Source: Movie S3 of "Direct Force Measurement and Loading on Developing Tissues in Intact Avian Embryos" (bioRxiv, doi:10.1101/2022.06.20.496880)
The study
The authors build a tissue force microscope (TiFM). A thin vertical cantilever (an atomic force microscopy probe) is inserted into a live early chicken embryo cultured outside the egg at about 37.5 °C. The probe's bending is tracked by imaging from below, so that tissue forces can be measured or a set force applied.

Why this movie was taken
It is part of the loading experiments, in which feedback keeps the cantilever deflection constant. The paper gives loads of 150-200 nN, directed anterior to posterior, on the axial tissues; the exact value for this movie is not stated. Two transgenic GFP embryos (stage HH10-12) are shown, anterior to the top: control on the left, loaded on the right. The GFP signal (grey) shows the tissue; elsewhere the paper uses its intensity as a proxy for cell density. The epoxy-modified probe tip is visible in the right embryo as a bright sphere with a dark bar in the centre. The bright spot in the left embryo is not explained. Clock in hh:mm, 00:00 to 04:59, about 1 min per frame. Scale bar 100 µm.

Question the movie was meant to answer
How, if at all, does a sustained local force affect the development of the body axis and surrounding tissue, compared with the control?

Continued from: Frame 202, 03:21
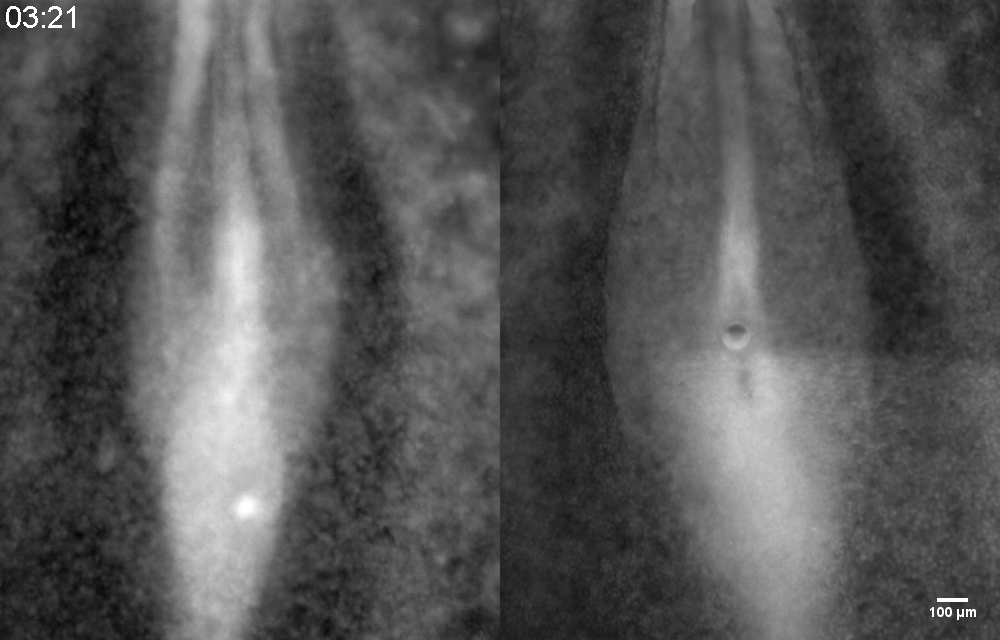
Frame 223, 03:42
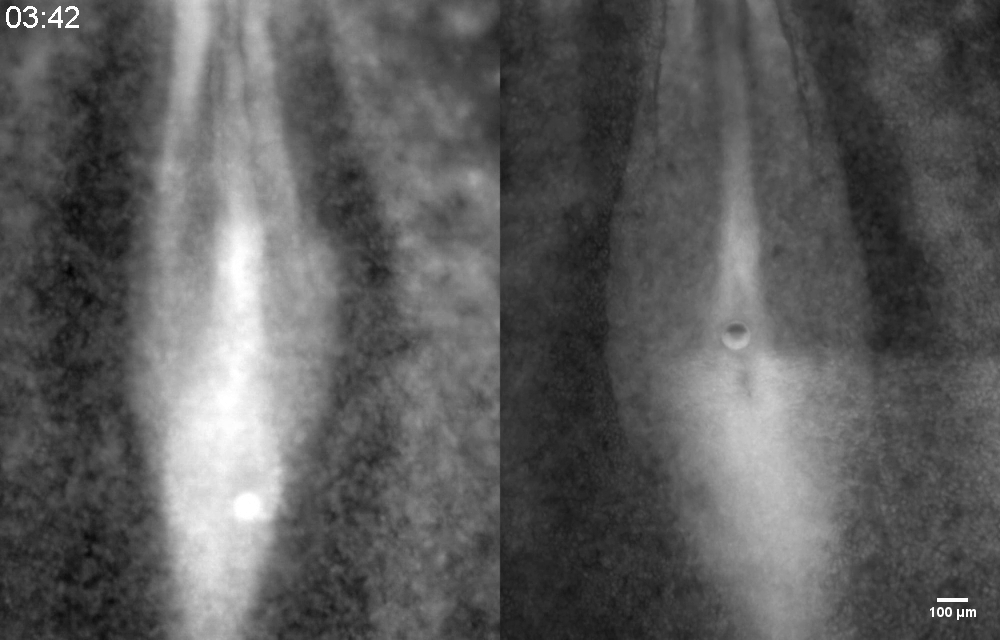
The loaded axis keeps elongating around a still probe. The probe shows no resolvable travel in 21 min and its total stays near 355 µm, but axial band 400 µm anterior to it slides headward by about 17 µm, the adjacent mesoderm by about 14 µm and tissue beyond the flanks by about 25 µm. The contact thus still moves back relative to its surroundings at about 1.2 µm/min, and the axial band remains joined to it while stretching. The stillness of the probe alone therefore does not show that tissue resistance balances the load. The progenitors posterior to it stay in place over this interval.

In the control, progenitors move back by about 10 µm while the anterior axis and mesoderm move headward by about 20 µm, so regression relative to the surroundings runs at the same rate as in the loaded embryo. Its progenitor domain and axial band brighten gradually, and the spot looks larger as it saturates. The background brightens too, so this is poor evidence for cell packing; focus or illumination is more likely, though GFP accumulation could contribute.

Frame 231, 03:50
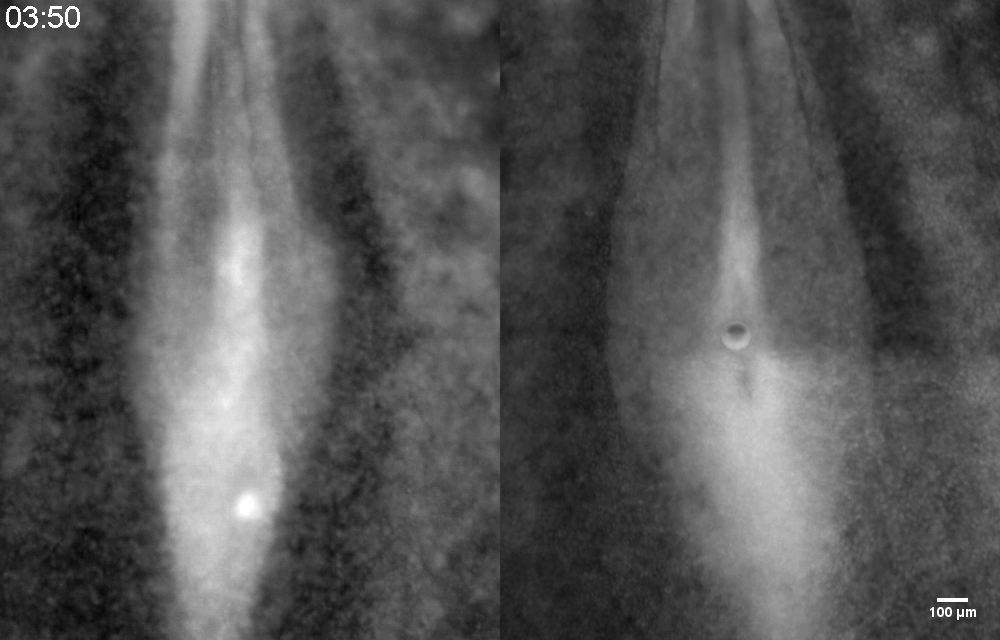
The loaded axis continues to lengthen slowly at the probe. The probe moves by less than 2 µm in 8 min, while tissue beyond the flanks slides headward by about 7 µm and the axial band 400 µm anterior to the contact by about 3 µm. The band stays joined to the contact and the flanks keep their outline. Eight minutes gives only a small displacement, but it has the same direction and pace as before, so the tissue is not simply being held at one length. The movie does not show whether the load persists, nor whether the probe or the embryo's own growth fixes the point of no motion.

In the control, the anterior axis and surrounding tissue also slide headward by about 7 µm, while the progenitors stay nearly in place. Its progenitors, axial band and surroundings dim together, mostly in the last few minutes, and the spot looks smaller as it saturates less. Cells could not thin out or lose stable GFP that fast without a shape change, so illumination or focus is the likely cause. This rapid reversal also makes GFP accumulation a less likely explanation for the earlier brightening.

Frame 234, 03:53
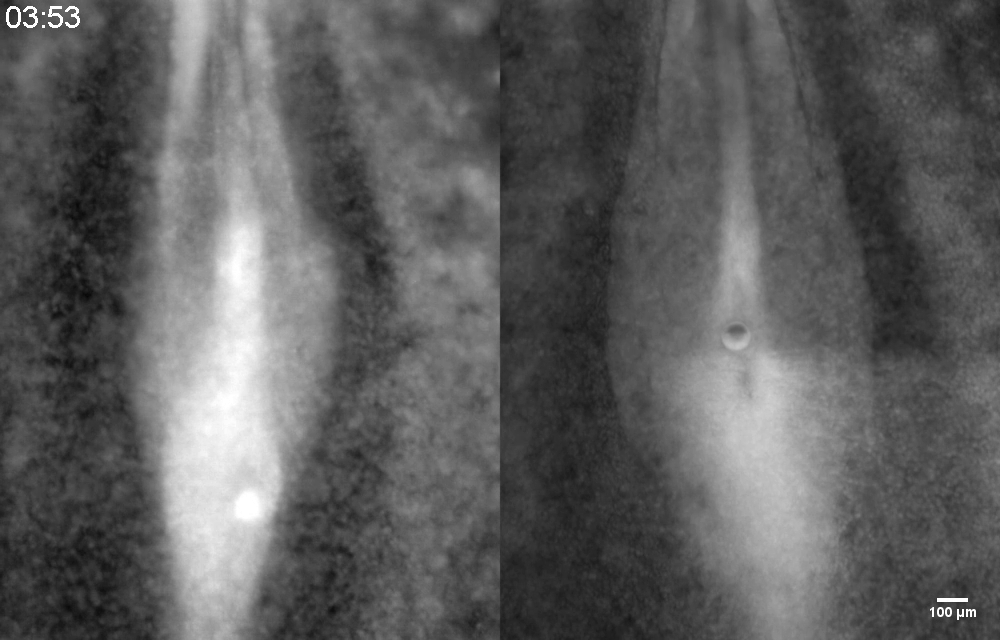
Neither embryo visibly changes shape in these three minutes. In the loaded embryo the probe does not resolvably move, the axial band still reaches the contact and the flanks keep their outline. Surrounding tissue shifts headward by at most about 3 µm, which is what continuing slow elongation would give, but the interval is too short to measure it well or to say what force the probe still exerts.

In the control, the progenitor domain and axial band regain GFP signal step by step over the three minutes, and the posterior spot looks larger again as it saturates, while the midline junction, flanks and spot stay in place. Cells could not pack more densely or mature that much GFP so quickly without the tissue narrowing, so illumination or focus remains the likely cause. The loaded embryo's signal rises far less, within its usual jitter, so GFP differences between the two embryos cannot be read directly as differences in cell density.

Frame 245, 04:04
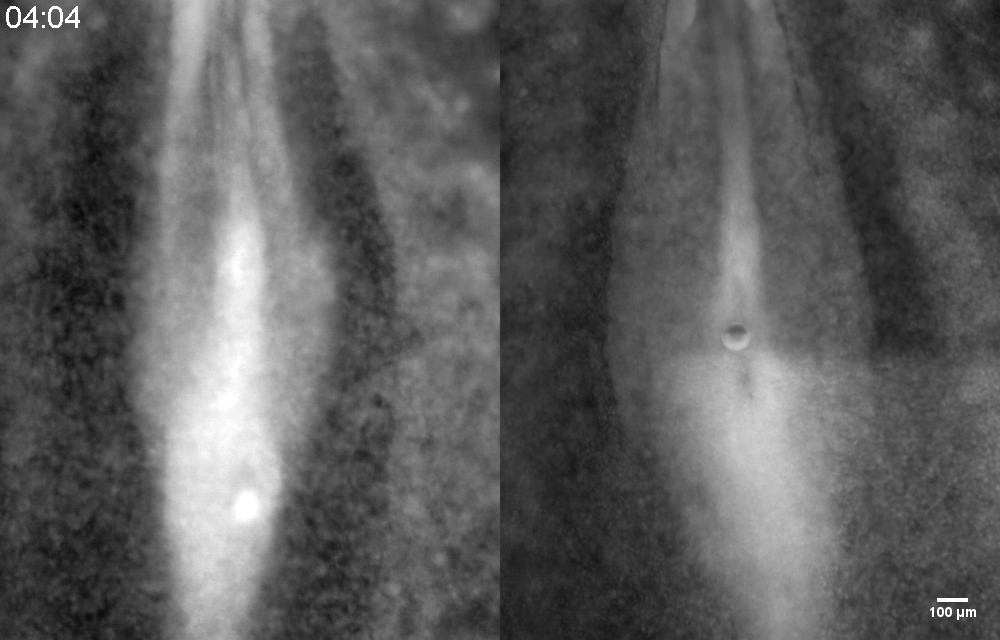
The loaded axis keeps extending while the probe stays almost still. The probe moves by about 1 µm in 11 min, yet tissue beyond the flanks slides headward by about 11 µm and the axial band and mesoderm by about 5 µm, so the contact still retreats from its surroundings at about 1 µm/min. The axial band stays continuous up to the contact. The tissue is therefore not behaving as a solid at its limit; it is still deforming slowly, at a rate similar to the control's. Whether the load still adds to this cannot be told, because the force is not shown.

Near the anterior end, a rounded edge beside one paired band becomes clearer while a crease along the opposite flank fades. Slow folding could do this, as could headward tissue movement bringing other structures into view, or focus.

In the control, the progenitors move back by about 5 µm as the surrounding mesoderm slides headward by about 10 µm, so regression continues. Its tissue contrast also shifts, which is weak evidence for cell packing.

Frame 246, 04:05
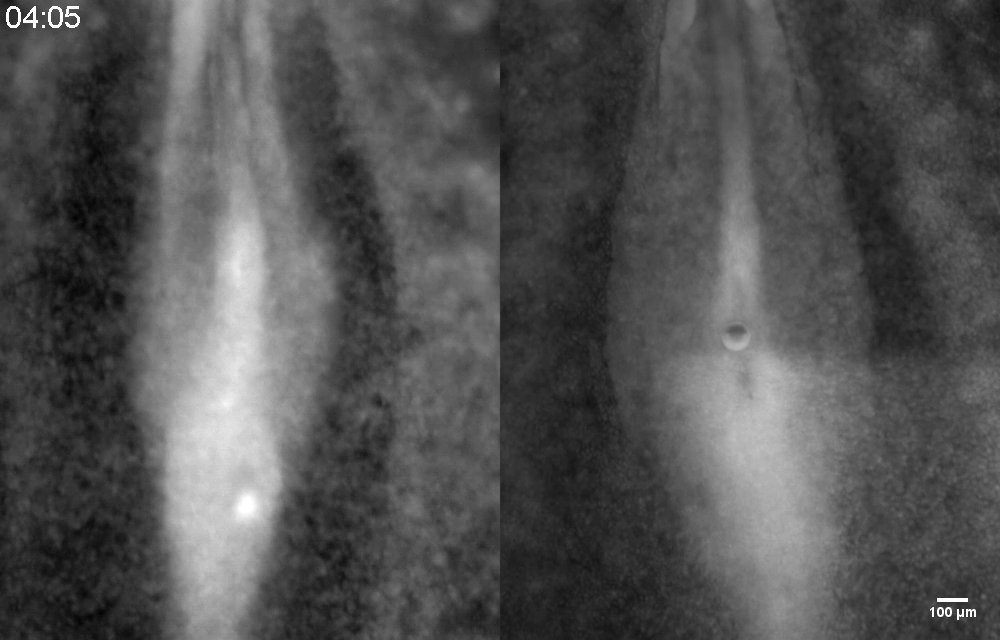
Neither embryo visibly changes shape in this minute. In the loaded embryo the probe stays put, the axial band still runs unbroken to the contact and the flanks keep their outline. Slow extension at about 1 µm/min would move the surroundings by less than a pixel, so one minute neither shows nor excludes it.

In the control, the progenitor domain, axial band and adjacent mesoderm lose about a tenth of their GFP signal together within the minute, and the posterior spot looks smaller as it saturates less, while the midline junction and flanks stay in place. Cells could not spread apart or lose stable GFP that fast without the tissue widening or thinning, so illumination, exposure or display scaling is the likely cause. The loaded embryo also dims, by a little under a tenth, but changes of that size come and go there from minute to minute. Only a lasting change in GFP, accompanied by a change in tissue shape, should be read as altered cell density.

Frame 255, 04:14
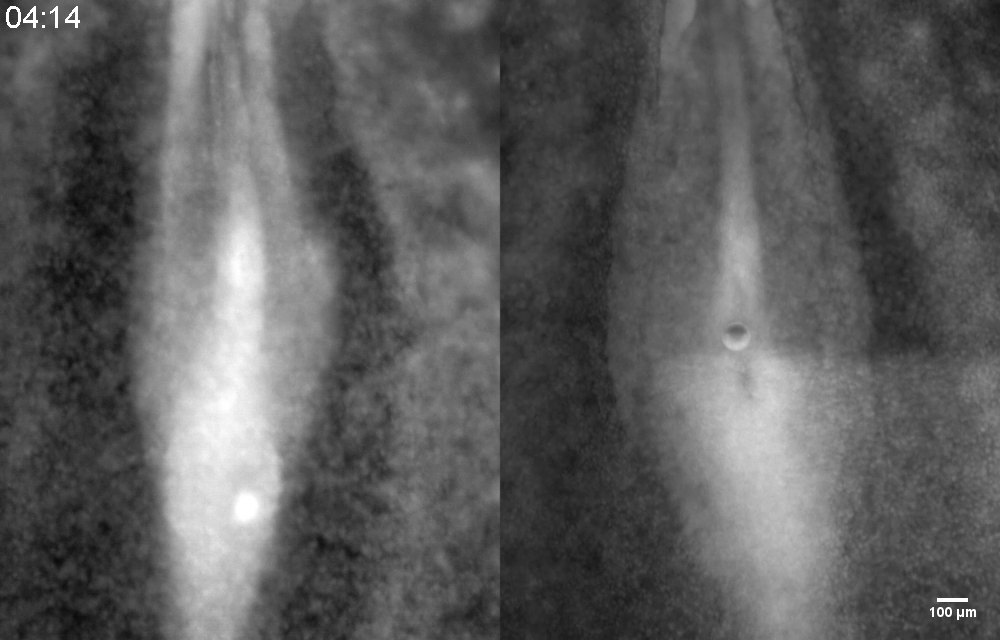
The loaded axis continues its slow extension. The probe moves by less than 1 µm in 9 min and the axial band still runs unbroken to the contact, while the mesoderm beside it slides headward by about 6 µm and tissue beyond the flanks by about 9 µm. The contact so far keeps retreating from its surroundings at about 1 µm/min, as it has since the probe slowed. The stillness of the probe is thus not rest of the tissue, and it does not show what force the tip still exerts.

In the control, the progenitors move back by about 3 µm while the anterior axis and adjacent mesoderm slide headward by about 10 µm, a similar rate of elongation. Its progenitor domain and axial band regain GFP signal gradually, and the spot looks larger as it saturates. This reverses the dimming at 04:05 with too little narrowing to explain it, so illumination, focus or display scaling remains a better explanation than cells packing together.

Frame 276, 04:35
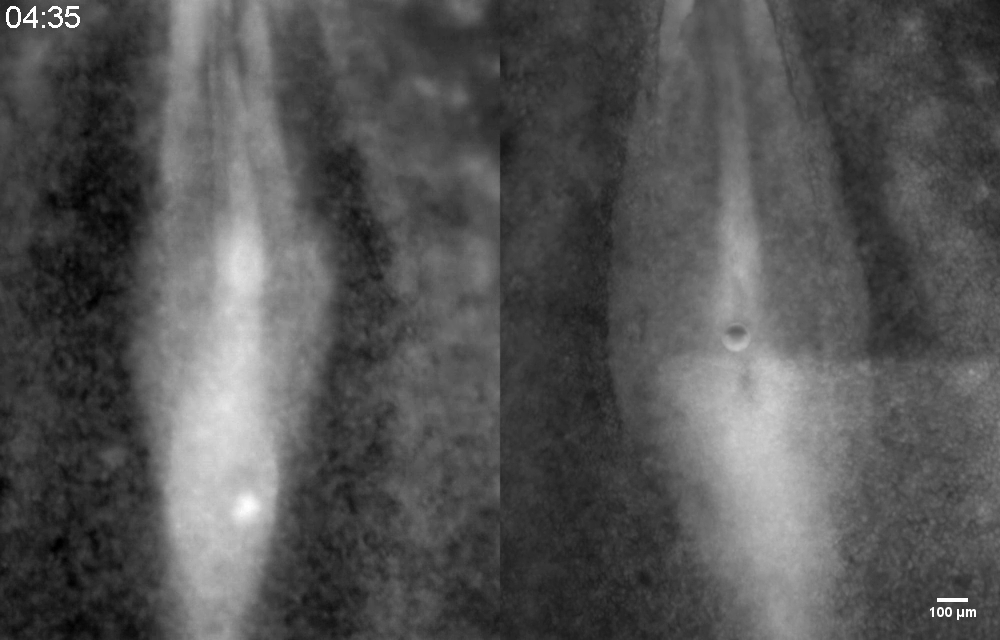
The loaded axis is still elongating around the probe. The probe creeps posteriorly by about 3-4 µm in 21 min, a small but resolvable advance, while tissue beyond the flanks slides headward by about 21 µm and the axial band and mesoderm by about 8 µm. The contact thus retreats from its surroundings at just over 1 µm/min, and the band stays joined to it. The force is not shown, so a feedback or probe-travel limit could have turned the tip into an anchor, while a persisting load could equally be adding little to normal extension.

The control elongates as fast: its progenitors move back by about 5 µm while the surrounding tissue slides headward by about 16 µm, about 1 µm/min or 60 µm/h of relative retreat. Active elongation therefore remains a strong candidate for the loaded embryo's slow motion as well. The control's GFP signal falls across progenitors, axial band and posterior spot only in the last few minutes, without a matching shape change, again favouring illumination or focus over cell thinning.

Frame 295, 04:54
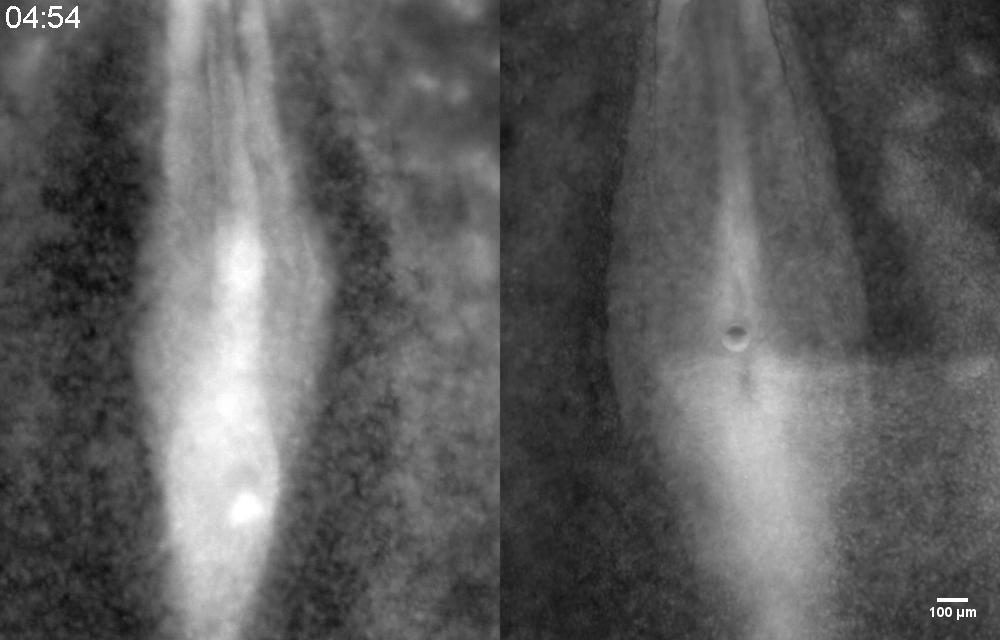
The loaded axis goes on extending at its slow rate. The probe advances by about 1 µm in 19 min, while tissue beyond the flanks slides headward by about 18 µm and the band 400 µm anterior to the contact by about 11 µm, so the contact retreats from its surroundings at about 1 µm/min. The axial band stays unbroken up to it. Since 03:21 the probe itself has crept by about 7 µm, but the axial tissue anterior to it has stretched by far more. The tissue has therefore not come to rest: after yielding quickly to the push, it now extends at a pace like the control's, with the force on the tip unknown.

In the control, the progenitors move back by about 6 µm while the anterior axis and mesoderm slide headward by about 12 µm, so regression continues. Its progenitors and axial band brighten, most strongly in the last few minutes, and a dim rounded patch beside the spot becomes clearer. Illumination or focus explains this better than cell packing.

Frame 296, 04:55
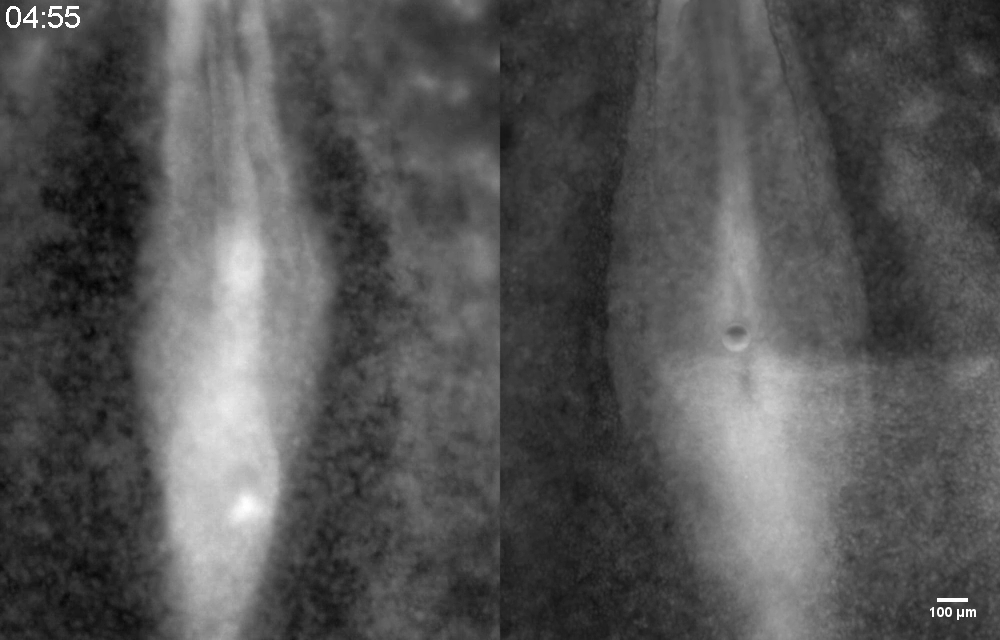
Neither embryo visibly changes shape in this minute. In the loaded embryo the probe stays put, the axial band still runs unbroken to the contact and the flanks keep their outline. Slow extension would move the surrounding tissue by only about 1 µm, too little to resolve here, so the minute does not show rest or a change in resistance.

In the control, the progenitor domain, axial band, adjacent mesoderm and surrounding tissue lose GFP signal together, and the posterior spot looks smaller as it saturates less, while the midline junction and flanks stay in place. Cells could not spread apart or lose stable GFP that fast without the tissue changing shape. This reverses the brightening seen by 04:54, so illumination, exposure or display scaling probably explains both. The loaded embryo dims far less, within its usual jitter, so the swing says nothing about how load affects cell density.

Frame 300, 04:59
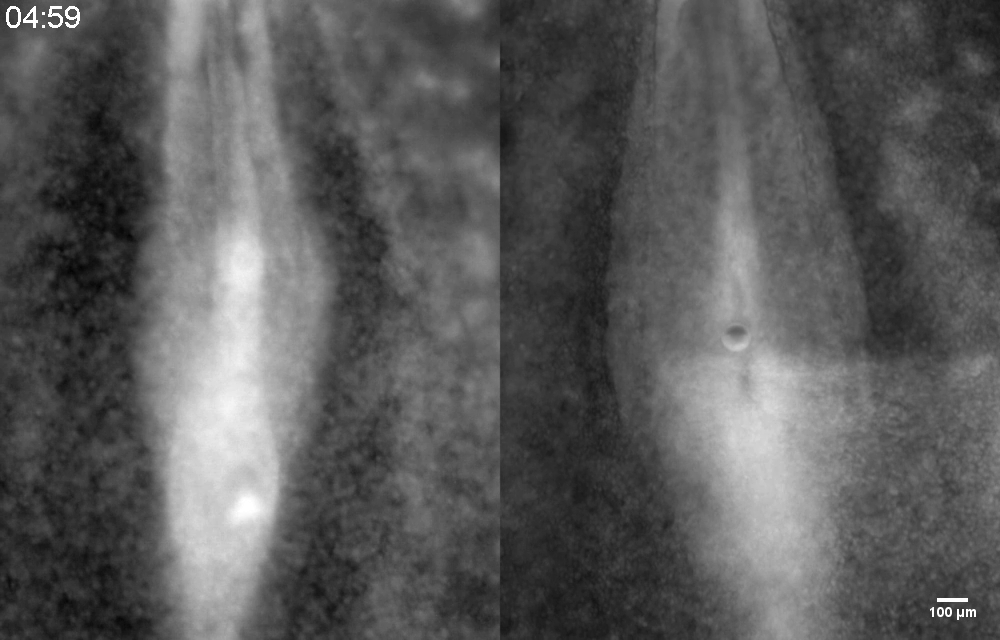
Neither embryo visibly changes shape in these last four minutes. The loaded embryo's probe stays put and the axial band still runs unbroken to it, while surrounding tissue slides a few micrometres further headward. The probe has travelled about 363 µm, mostly in the first hour and a half, but the axis has never stopped lengthening: since 03:21 the contact has kept retreating from the tissue beside it at about 1 µm/min. The midline first yielded to the push, probably by cells rearranging, drawing neighbouring mesoderm part of the way with it, and then extended at about the control's pace. The movie ends without showing release of the load, so stored elastic strain cannot be told from permanent rearrangement, nor can a persisting force be told from a feedback limit or a changed grip.

In the control, the midline junction and flanks move by no more than a few micrometres, as slow elongation would predict. Its progenitors, axial band and spot brighten together until 04:58 and then dim slightly, too fast and too reversible for cell packing, so illumination or focus remains the likely cause.

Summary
In these embryos, progenitors around the regressing node supply cells to the axis, while convergence and neural folding are known to narrow it. In the loaded embryo, the probe moved posteriorly at about 3 µm/min until around 01:20, slowed to about 1.4 µm/min by 01:47 and crept only about 7 µm after 03:21, for about 363 µm in all. Near-stillness of the probe was not rest of the tissue. From about 02:30 the anterior axis, mesoderm and surrounding tissue slid headward in both embryos. Relative to that tissue, the loaded contact retreated at 2-2.8 µm/min until about 01:20 and then at about 1 µm/min to the end, while the control's progenitors retreated at about 1.1 µm/min for most of the movie.

The axial band narrowed from roughly 165 to 120 µm near the contact and stayed continuous. A 1 mm length of midline stretched by about 28% with load and 20-24% in the control. Material points in the flanks converged by about a fifth in both. Rapid GFP swings were probably imaging changes.

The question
The movie answers partly. A sustained local push roughly doubles axis extension for about 80 min (frames 00:00 to 01:20), agreeing with the authors' caption that the loaded embryo elongates faster; afterwards its pace matches the control (01:47 to 04:59). The extra stretch lies anterior to the contact, where the band lengthened by about 27% by 01:29 against 5% in the control; progenitors posterior to it moved back as a block. Mesoderm 190 µm to the side followed at about 60% of the probe's travel by 01:29, and tissue further out by less. The axis was not torn or bent. Whether later development changes stays open. There is one embryo per condition, their starting shapes differ, the surrounding tissue used as reference also moves, the force is not displayed and the load is never released.

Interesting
1. The load's effect faded while elongation went on at the control's rate. The stretched band or lateral coupling may have taken up the load, a feedback or travel limit may have turned the probe into an anchor, or the tip may have lost grip. Confidence is high for the motion, low for the cause. Log the force, then unload and measure recoil.

2. The push dragged mesoderm well beyond the narrow probe, with motion falling off sideways. A related study likewise found that pulling posteriorly with a narrow probe extended the neural tube, presomitic mesoderm and lateral plate (PMC11466625). Confidence in coupling is good, although some shared motion could be whole-embryo drift. Track labelled cells and test after weakening fibronectin or other matrix between tissues.

3. A narrow dark midline cleft posterior to the probe is faint by about 00:14 and darker by 02:10, persisting to 04:59. It could be a deepened streak groove, local damage or probe shadow; a compression fold is less likely because the progenitors did not shorten. Confidence in a tissue origin is low. Retract the probe, then section or image in depth.

